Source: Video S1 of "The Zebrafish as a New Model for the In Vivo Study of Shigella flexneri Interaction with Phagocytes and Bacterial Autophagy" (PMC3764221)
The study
The authors inject Shigella flexneri into zebrafish larvae, follow the infection in the living animal, and examine how macrophages and neutrophils interact with the bacteria and what role autophagy has.

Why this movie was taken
It is part of the basic description of Shigella-phagocyte interactions. An anaesthetised 72 hpf mpeg1:G/U:mCherry larva (macrophages red) received a sublethal dose of wild-type GFP-Shigella (green) in the bloodstream and adjacent mesenchyme. Neutrophils carry no label of their own. White arrows mark macrophages; yellow arrows (numbered 1 to 3 at the start) mark cells the authors identify as neutrophils. Single panel, caudal area, rostral to bottom right, dorsal to top right. Each frame is a confocal maximum projection of 25 planes 2 µm apart, one every 1 min 7 s. The clock starts at 0, which is 20 min after injection, and runs about 2 h 10 min. Scale bar 50 µm.

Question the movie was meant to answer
Where are the injected bacteria relative to macrophages and neutrophils, and what happens to the bacteria and to these cells over the following two hours?

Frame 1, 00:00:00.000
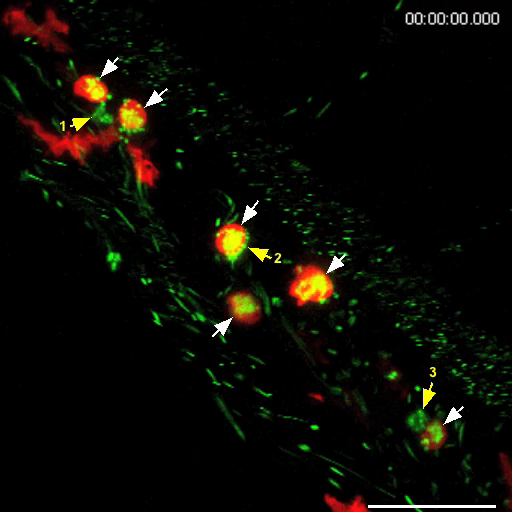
At 72 hpf the larva relies on innate immunity, with macrophages and neutrophils as its main professional phagocytes. Both normally engulf bacteria into phagosomes that acidify and fuse with lysosomes or granules. In mammalian cells, *Shigella* can break out of the phagosome and kill macrophages by pyroptosis, whereas neutrophils usually destroy it. The movie tests how that contest runs in a living animal after a sublethal dose.

Twenty minutes after injection, uptake is already well advanced. The six arrowed macrophages are compact and rounded, with dense GFP signal overlapping their mCherry, so they have probably engulfed many bacteria, although a projection alone cannot prove internalisation. Other mCherry-positive cells remain irregular and spread with little GFP, so the load is very uneven.

Neutrophils show only through the bacteria they carry: 1 and 3 are mCherry-negative clusters beside loaded macrophages, and 2 is a GFP rim against one, hard to separate from its neighbour.

Many bacteria remain outside these cells. *Shigella* lacks flagella, so the fine dashes in the dorsal band are probably bacteria swept along by blood, while the longer ventral streaks may lie in mesenchyme or small vessels. GFP persistence or loss will hint at bacterial fate, though acidic phagosomes can also dim it.

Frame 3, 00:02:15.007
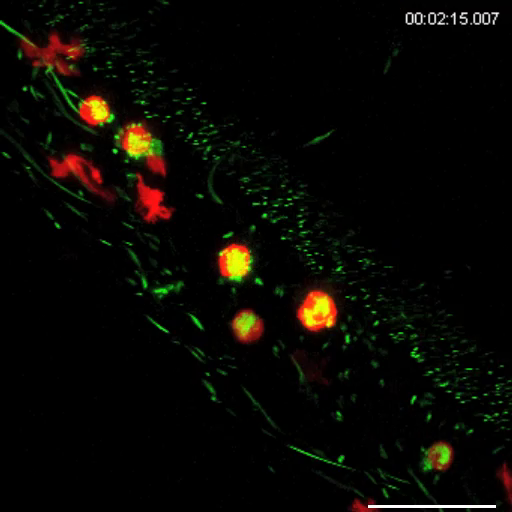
The bacteria-laden phagocytes have begun to behave differently: the loaded macrophages stay put while the neutrophils keep moving. All six macrophages keep their spacing once tissue drift is discounted, and the largest has gone from lobed to smooth and rounded. That probably reflects loss of protrusions after heavy uptake, although early cytoskeletal damage by *Shigella* could look similar. Their mCherry persists, so there is no sign yet of lysis. The lightly loaded macrophages still reshape their protrusions.

Neutrophil 1 appears to have crossed or skirted its neighbouring macrophage to the far side, about 20 µm in just over two minutes, a plausible neutrophil speed. Neutrophil 3 now presses against its macrophage, perhaps gathering bacteria at its surface. A ventral mCherry-negative GFP cluster also moves and lengthens, possibly another laden neutrophil.

Ventral streaks are replaced between frames, and many are far longer than one bacterium, which favours bacteria carried by flow during scanning over stationary mesenchymal bacteria.

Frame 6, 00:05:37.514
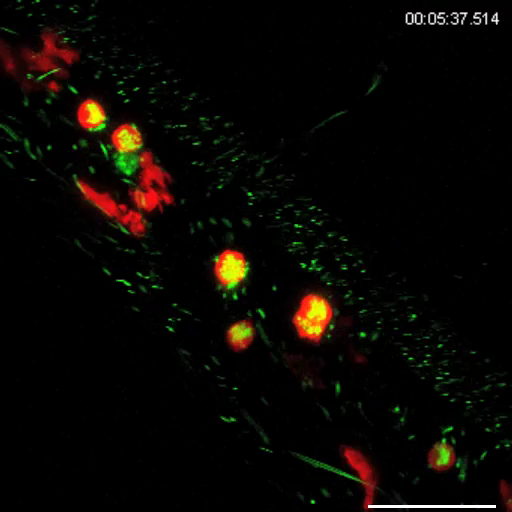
The phagocytes are now divided between moving and nearly stationary cells. The neutrophil followed as 1 has slid about 10 µm around its loaded macrophage over three minutes and now sits beneath it as a compact, mCherry-negative cell. Its GFP is hazy with a few puncta, which suggests closely packed bacteria, perhaps some already leaking GFP as they are killed. Neutrophil 3 can no longer be placed with confidence: the cluster below its macrophage has gone, leaving GFP on other sides.

Lightly loaded macrophages are crawling: two have drawn closer together beside neutrophil 1, and another has stretched in from the ventral margin, possibly following bacterial or host signals. The six loaded macrophages still hold position and retain both GFP and mCherry.

The largest is lobed again, so its rounding was reversible and is weak evidence of cytoskeletal damage, although two overlapping cells remain possible. The ventral cluster shifted too far between frames, then was lost, so bacteria carried by flow now seem likelier than a crawling neutrophil.

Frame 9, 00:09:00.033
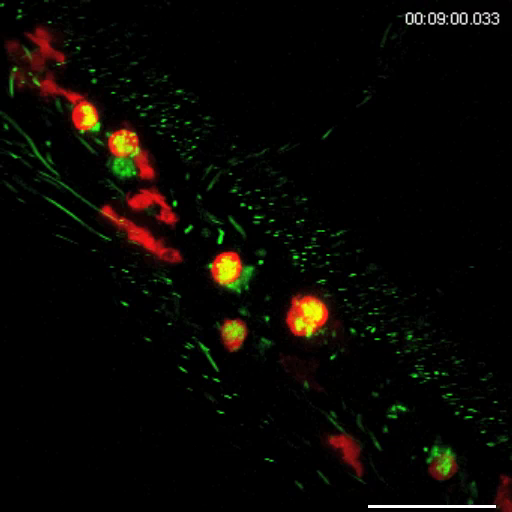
Neutrophils are staying in close contact with loaded macrophages while they move. Neutrophil 1 has stopped travelling and sits against the same macrophage, its GFP still resolving into puncta, so most of its bacteria have probably not yet been destroyed. Another mCherry-negative GFP cluster, perhaps neutrophil 2, has shifted to the rostral side of the central macrophage. At the most rostral loaded macrophage, a cluster, plausibly neutrophil 3, reappeared on the ventral side and then moved several micrometres around to the dorsal side. These neutrophils may be collecting bacteria at the macrophage surfaces, but transfer itself is not visible.

The lightly loaded macrophages remain vigorous. The elongated ventral one crawled about 15-20 µm rostrally, and a mCherry-poor, GFP-free vacuole lies near its leading end, possibly a macropinosome or an emptied phagosome. Further caudally, another has extended a process to the first loaded macrophage. The loaded macrophages stay rounded and keep their mCherry, showing no lysis, and circulating bacteria remain abundant.

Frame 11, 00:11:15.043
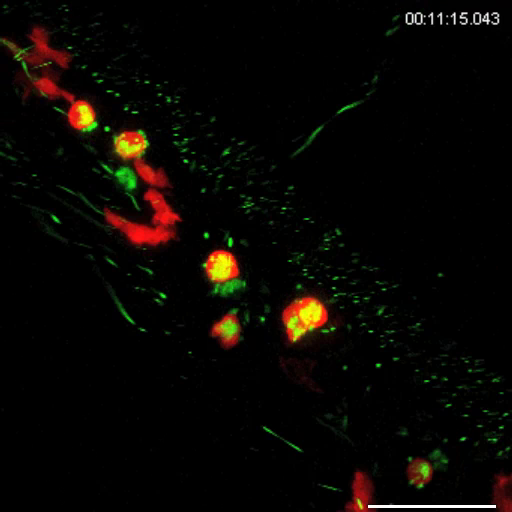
Contacts between neutrophils and loaded macrophages are being broken and remade. Neutrophil 1 steadily separates from its macrophage, opening a gap of a few micrometres, and its compact GFP load goes with it while the macrophage stays brightly GFP-filled. Whatever it collected there, the macrophage was not emptied.

Around the central macrophage, probable neutrophil 2 compacts, then spreads along the ventral side, as a crawling amoeboid cell would. At the rostral pair, the cluster taken as neutrophil 3 barely moves; the macrophage itself shifts about 9 µm away ventro-caudally. That cluster also dims, perhaps from acid-quenched GFP or bacterial loss, though too briefly to judge killing.

Loaded macrophages are therefore not all immobile, as earlier notes implied, and the smaller central one grows angular protrusions, arguing against general cytoskeletal paralysis. The largest now shows a cleft, favouring two apposed cells without proving it. Two lightly loaded macrophages meet as the elongated one draws in its leading end; its vacuole is no longer visible. No lysis is evident.

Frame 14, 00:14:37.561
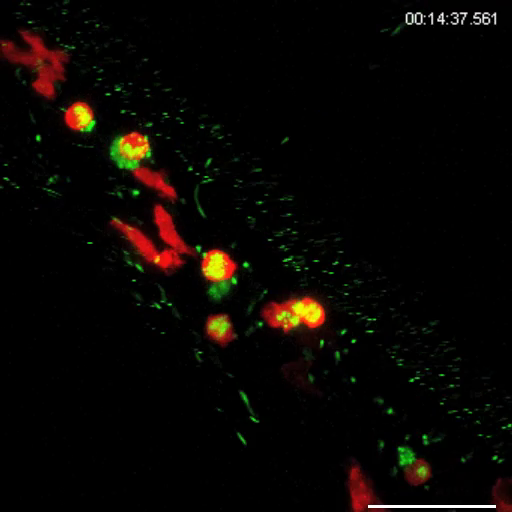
Neutrophils keep returning to loaded macrophages rather than leaving them. Neutrophil 1 stretches back across the gap, then spreads as a crescent along the caudo-ventral side of its macrophage, its GFP still granular. It may be taking up bacteria from the macrophage's surface, but the macrophage remains full and no transfer is visible. The cluster taken as neutrophil 3 passes over the rostral macrophage and emerges on its caudal side, bright again, so its earlier dimming was no sign of killing. Probable neutrophil 2 stays put, compact and hazy.

The largest loaded "macrophage" draws out to about 25 µm as its two lobes separate, strengthening the case for two apposed cells. The more ventral one pushes out a GFP-poor protrusion, so a substantial bacterial load has not abolished its motility.

The two lightly loaded macrophages that had met now part and elongate rostrally, one reaching the central loaded macrophage. The other shows a new GFP spot, possibly fresh uptake. No macrophage has visibly lysed.

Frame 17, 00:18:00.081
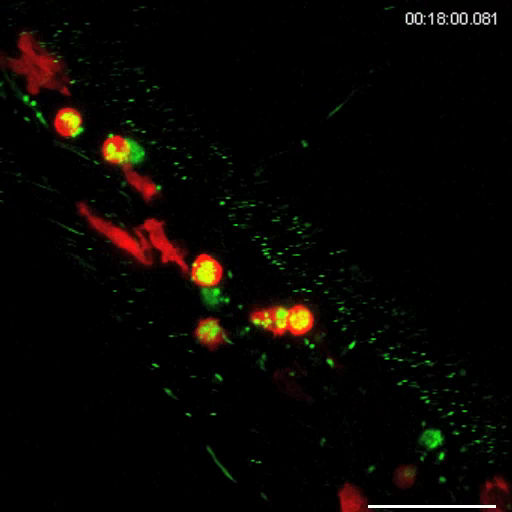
Neutrophil 1 has crawled around its loaded macrophage while staying in contact. Its mCherry-negative body passes from the caudo-ventral to the rostro-dorsal side, roughly half the circumference, then compacts with smoother GFP. That may reflect partial bacterial breakdown or simply tighter packing. The macrophage remains full.

Neutrophil 3 instead leaves its macrophage: it passes over it again, then moves dorsally and rounds up, with about 18 µm now between their centres. The macrophage left behind is dimmer in both GFP and mCherry. Removal of bacteria is possible, but loss of the overlapping neutrophil and a shift in depth explain this as well, so it is not evidence of lysis. Probable neutrophil 2 stays put.

The largest pair now divides clearly into a round cell and an elongated, vacuole-rich one, which extends GFP-filled compartments into its protrusion. The ventral lightly loaded macrophage reverses caudally; its GFP spot vanished within a minute, so my suggestion of fresh uptake was weak. Its neighbour nearest neutrophil 1's macrophage has gained a GFP spot at its tip, possibly bacteria being captured.

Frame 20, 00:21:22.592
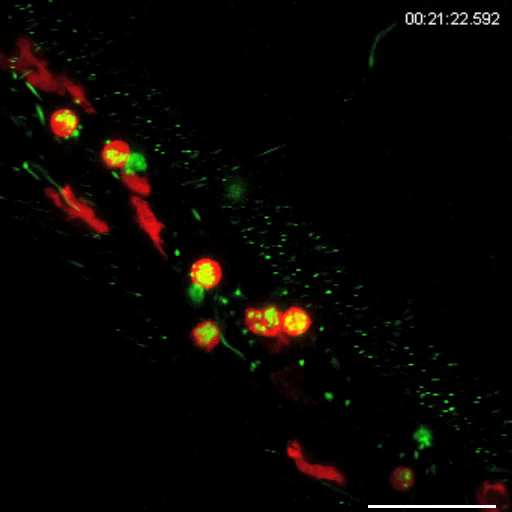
The lightly loaded macrophages now do most of the migrating, while the heavily loaded ones stay anchored. A GFP-poor macrophage enters from the rostro-ventral margin and crawls caudally about 20 µm, alternately spreading and elongating. The ventral lightly loaded one continues caudally at roughly 5 µm/min, and another breaks contact with the central loaded macrophage, which remains full. Low bacterial load and motility thus go together here, though which causes which is unclear.

Neutrophil 1 stays on its macrophage, shifting slightly rostrally, and meets the neighbouring lightly loaded macrophage as that cell pulls back. Its GFP turned granular again before compacting, so the earlier smoothness was weak evidence of bacterial breakdown. The neighbour's GFP spot lasted a few minutes, then vanished; detachment or digestion could explain that.

Probable neutrophil 2 slides ventrally around the central macrophage. The vacuole-rich macrophage withdraws its protrusion and rounds up, retaining GFP-filled compartments. The macrophage neutrophil 3 left still holds GFP puncta, so it was not emptied. No lysis is evident.

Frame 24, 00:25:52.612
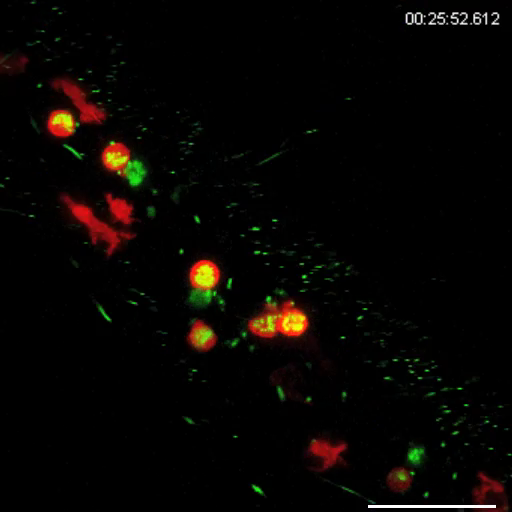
The neutrophils remain tied to loaded macrophages. Neutrophil 3 stretches and scatters its GFP granules over about two minutes, then compacts closer to the macrophage it had left; their centres are now about 12 µm apart instead of 18 µm. Its departure was therefore only an excursion, and its smaller GFP area may reflect repacking as easily as killing. Neutrophil 1 slides a few micrometres rostrally along its macrophage, still granular. The mCherry-positive body beneath it shrinks toward that macrophage, so it may have been the macrophage's own process rather than the retreating neighbour described earlier.

The lightly loaded macrophages keep searching without a shared direction. The ventral one reverses rostrally while its neighbour crawls about 13 µm caudally; they meet, then lie side by side with branched tips. The two most caudal ones part. GFP-poor processes emerge dorsally behind the largest pair, near free bacteria, and could belong to either cell or a third macrophage. All six loaded macrophages retain GFP and mCherry, showing neither clearance nor lysis.

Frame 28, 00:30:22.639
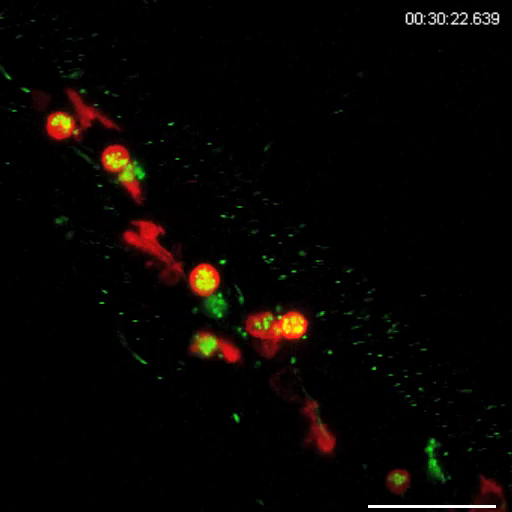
The lightly loaded macrophages now probe the anchored phagocytes, touching and reversing without visibly taking their bacteria. The ventral pair merges into a multi-branched group, moves about 15 µm rostrally and sends a vacuolated tip to the central loaded macrophage. Further rostrally, a GFP-poor macrophage reaches toward neutrophil 3's macrophage, then turns back.

An mCherry-positive body emerges over three minutes beyond neutrophil 1, and some of the GFP there now overlaps mCherry. This reopens the possibility of a separate macrophage rather than a process of the loaded one. It may hold some of the bacteria credited to the neutrophil, although overlap in depth looks the same.

Neutrophil 3 stretches to about 18 µm and shifts away again, its GFP strung along the body, as a crawling cell would. Probable neutrophil 2 slides rostrally only in the last minute.

The smaller central macrophage apparently pushes out a broad, GFP-poor lobe, again showing that bacterial load need not abolish protrusion. All six loaded macrophages persist.

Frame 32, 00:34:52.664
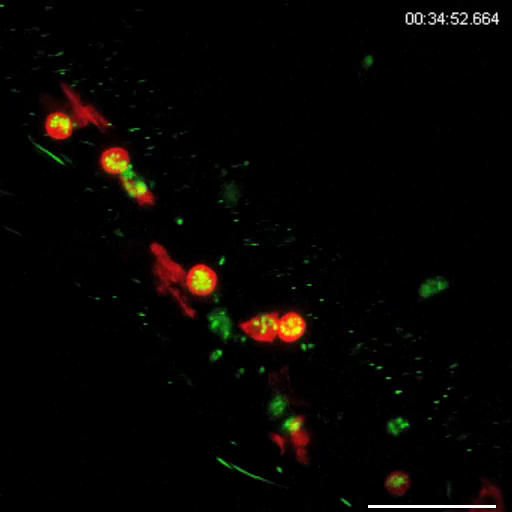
The first loaded macrophage is lost. The smaller central one has both GFP and mCherry at 30:22, and both have gone by 31:30, too fast for gradual digestion or photobleaching. In another infected larva of this study, a dying macrophage lost its mCherry between two frames but left most of its GFP in place. Here the two signals fall together, which favours detachment or movement out of the imaged depth, although lysis with dispersal is not excluded. Its last GFP-poor lobe may have been an early sign of this, so it need not have been a healthy protrusion. A small mCherry-negative GFP cluster appears near the site one frame later and persists. Others appear beside a lightly loaded macrophage about 40-50 µm rostrally, partly overlapping it. They could be released bacteria or other laden neutrophils.

Neutrophil 2 leaves the central macrophage and spreads toward the largest pair, near the lost cell. Neutrophil 3 moves about 20 µm caudally, mostly in one minute, then compacts. Neutrophil 1's GFP shifts rostrally with the mCherry-positive body, strengthening the case that a second macrophage holds some of those bacteria.

The other loaded macrophages persist. Free, streaming bacteria have fallen to about a third of their early number, so they are leaving the local circulation without a matching gain in these cells.

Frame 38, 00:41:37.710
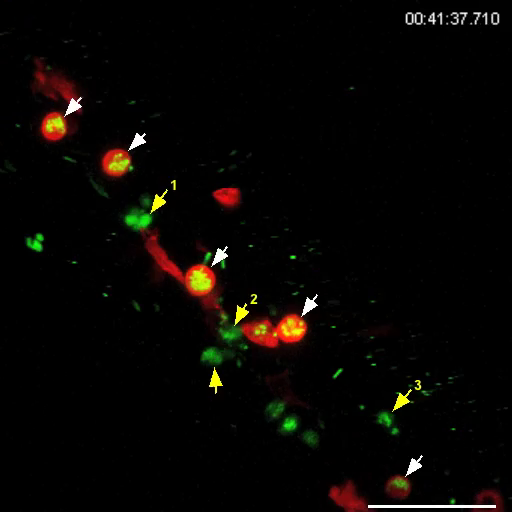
Neutrophil 1 now leaves its loaded macrophage, carrying its bacteria with it. It stretches, detaches and compacts about 24 µm from the macrophage's centre. The neighbouring mCherry-positive body dwindles separately, so the overlap was probably projection, weakening my case that a second macrophage held those bacteria. The macrophage remains full.

Further rostrally, the lightly loaded macrophage crawls about 25-30 µm away, leaving its overlapping GFP clusters behind. They were therefore not its cargo; laden neutrophils are likelier. Near the lost macrophage, neutrophil 2 presses against the vacuole-rich macrophage while a second hazy cluster separates ventrally. The authors mark this as another neutrophil, perhaps drawn to debris or released bacteria. Neutrophil 3 strings out, then compacts without travelling far.

The macrophage beside the central loaded one branches, then extends toward neutrophils 1 and 2. A very long, GFP-poor mCherry streak appears ventrally once, probably a macrophage carried by flow during scanning. The remaining loaded macrophages persist, but the vacuole-rich one has lost about 30% of its GFP since 30 min while its mCherry and its round partner's GFP hold steady. Its bacteria are probably being digested or quenched by acid, or removed by the neutrophil.

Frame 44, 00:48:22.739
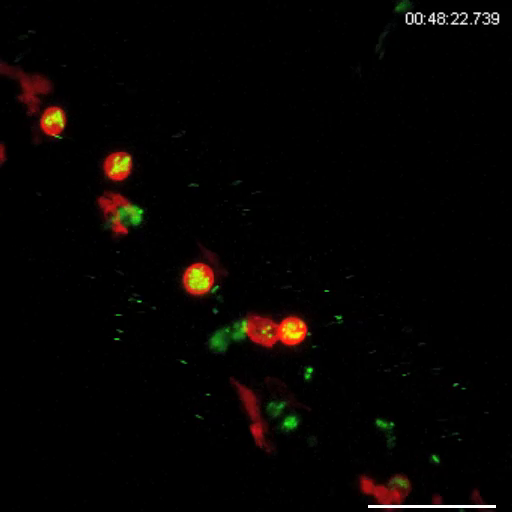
A lightly loaded macrophage now makes sustained contact with neutrophil 1. The cell that had been reaching from the central loaded macrophage crawls caudally by about 24 µm, detaching its tail as it arrives, and wraps around or overlies the neutrophil for several minutes. It may be trying to engulf a damaged neutrophil or capture its bacteria, but most of the GFP re-emerges mCherry-negative on the rostro-dorsal side, so complete uptake is not shown.

The vacuole-rich macrophage keeps emptying: its bright GFP compartments have shrunk to about half their area at 41:37, while its mCherry stays strong. Neutrophil 2 stays pressed against it and the second neutrophil rejoins, mainly in the last minute, so removal of bacteria is possible alongside digestion or quenching; transfer is not seen. Neutrophil 3 only strings out its load.

Rostrally, one lightly loaded macrophage crawls about 20 µm caudally, then reverses faster and touches the rostral loaded macrophage. Another arrives from the ventral side and lines up beside the GFP clusters, one of which has nearly faded, through bacterial breakdown or loss from the imaged depth. The other loaded macrophages stay anchored and GFP-filled, with no further lysis.

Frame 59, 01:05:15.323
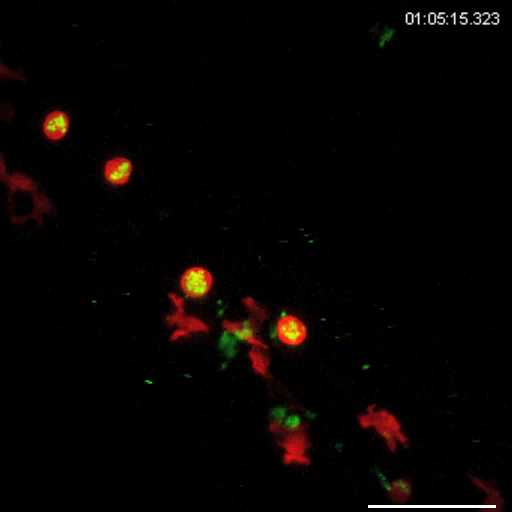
The vacuole-rich macrophage first finishes losing its bacterial signal, then loses its place. At about 52 min it is round and mCherry-bright but has only a faint punctum of GFP left, about a third of its total at 30 min, while its round neighbour keeps its load. It becomes irregular by 54 min as neutrophils press in, then narrows between their GFP clusters and leaves a gap by 1:03. Losing GFP while mCherry persists is unlike the death seen in another larva of this study, so digestion, quenching or removal of its bacteria is more likely. It may later have been scavenged, but crawling into the nearby branched macrophages is equally possible.

The macrophage overlying neutrophil 1 lets go and crawls to the central loaded macrophage, so it did not engulf the neutrophil. Neutrophil 1 stretches to roughly 25 µm, is perhaps the dim strand near that macrophage, then is lost.

Lightly loaded macrophages converge there, one overlapping a neutrophil's GFP. Probable neutrophil 3 returns to the rostral macrophage, its GFP thinned. Two rounded mCherry-positive cells, one with hazy GFP, appear suddenly dorsally, hold still for two to six minutes and vanish, probably delivered by blood; this keeps detachment plausible for the first lost macrophage. Free, streaming bacteria are now about a tenth of their starting number or fewer.

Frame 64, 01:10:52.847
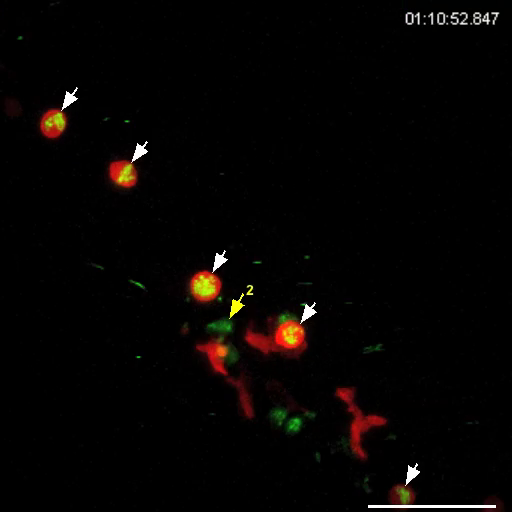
A lightly loaded macrophage now appears to be taking up part of a bacteria-carrying phagocyte. It crawls about 15 µm rostrally from beside the central loaded macrophage and covers the hazy GFP cluster ventral to neutrophil 2. From about 1:07:30 a compact body, roughly 4-5 µm wide and positive for both GFP and mCherry, stays with it, while the mCherry-negative GFP alongside shrinks to a dim crescent. Engulfment of a dying neutrophil or its bacteria would explain this, but so would overlap in depth. Neutrophil 2 escapes this contact, compacting and then elongating as a living, motile cell.

A second macrophage slides against the round survivor of the former pair, whose adjacent GFP cluster shifts dorsally.

Further rostrally, a macrophage leaves two rounded GFP bodies uncollected. They stay fixed, which weakens my reading of them as active neutrophils; dead cells or debris are possible. Neutrophil 3's presumed load fades and scatters. The five arrowed macrophages remain intact and GFP-positive, the rostral one faintly.

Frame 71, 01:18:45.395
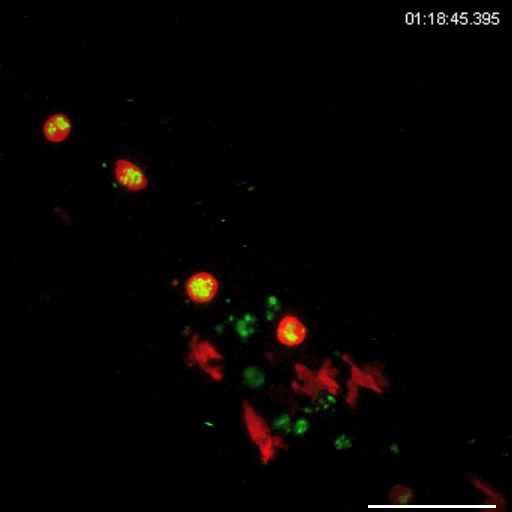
The lightly loaded macrophages inspect GFP-bearing cells and move on without clearly consuming them. The one over the hazy cluster ventral to neutrophil 2 pulls away by about 1:16:30. The cluster re-emerges mCherry-negative, nearly as large as a cell, so my suggestion of engulfment now looks wrong for most of it. It then rounds up with smooth, diffuse GFP while moving about 8 µm ventrally in two minutes, so it is probably a living neutrophil, perhaps filled with GFP leaked from killed bacteria.

Neutrophil 2 is still motile: it shifts about 10 µm rostrally, away from that macrophage, and its load resolves into bright clumps. The cluster beside the round survivor of the pair stretches, compacts, then detaches dorso-caudally, while that macrophage stays full.

The survivor's branched neighbour crawls about 20 µm rostrally to meet another near newly visible GFP granules, possibly debris. Ventrally, a long mCherry-positive strand forms, then separates, leaving one macrophage beside the two fixed GFP bodies.

The five loaded macrophages persist, though the most rostral is now very faint in GFP; the second caudal one elongates, so it is not paralysed.

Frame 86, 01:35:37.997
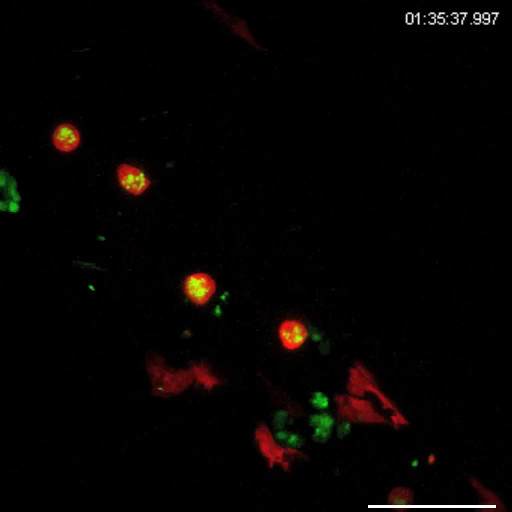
Bacteria-laden, mCherry-negative phagocytes are gathering into a loose cluster. The hazy cell ventral to neutrophil 2 crawls about 18 µm to the fixed GFP bodies by 1:21, so it is alive and motile. A bright GFP mass joins from the rostral side by about 1:27. Probable neutrophil 2 leaves the space between the central macrophage and the survivor of the pair after about 1:24 and crawls roughly 25 µm ventro-rostrally in eight minutes to join them. Dying cells or debris may be attracting neutrophils, as in other inflamed zebrafish tissues, but no signal is visible here.

The cluster that had detached from the pair's survivor returns and travels from its caudal to its rostro-dorsal side, while that macrophage stays full.

Lightly loaded macrophages surround the group, one curving along its ventral edge. The most rostral holds a GFP spot from about 1:24 to 1:33, the best sign yet of fresh uptake; it then disappears, through digestion, quenching or loss.

A granular, mCherry-negative GFP mass appears at the caudo-ventral margin, perhaps a heavily loaded neutrophil. Four loaded macrophages persist brightly without visible lysis or clearance. The rostral one remains a round body, dim in both markers, so depth may account for its weak GFP as well as bacterial loss.

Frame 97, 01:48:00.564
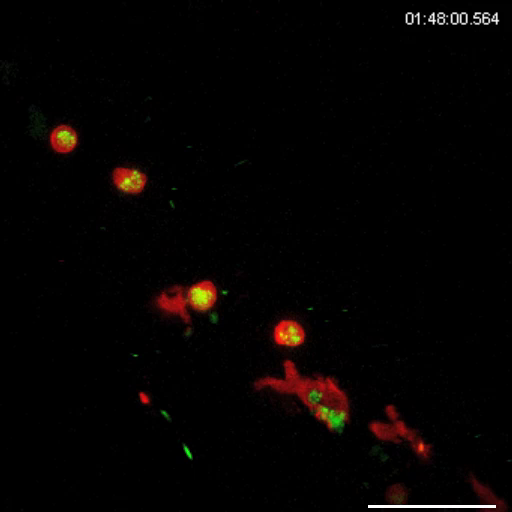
The lightly loaded macrophages now close in on the clustered mCherry-negative phagocytes, possibly to scavenge spent neutrophils and their bacteria. Two approach from opposite sides and form a continuous sheet over the cluster by about 1:43. The five or so separate GFP bodies are reduced to two or three, one sitting in an mCherry-free hollow like a phagocytic cup or large phagosome, another overlapping mCherry. This is the strongest sign of engulfment so far, but overlap in depth is a rival explanation. So is departure: a hazy body on the ventral edge stretches at about 1:44:40 and is gone a minute later, as a crawling neutrophil would.

Another hazy neutrophil circles the round survivor of the pair, then moves ventrally about 13 µm before disappearing. Further rostrally, a macrophage reaches a small mCherry-positive fragment and holds it at its tip, plausibly debris capture.

The ventral macrophage shrinks steadily to a small fragment, through death or loss from the imaged depth. Another emerges from behind the central loaded macrophage, which stays full.

Four loaded macrophages stay bright. The fifth, at the rostral margin, is still a rounded body but has almost no GFP left, with its mCherry dimmed too.

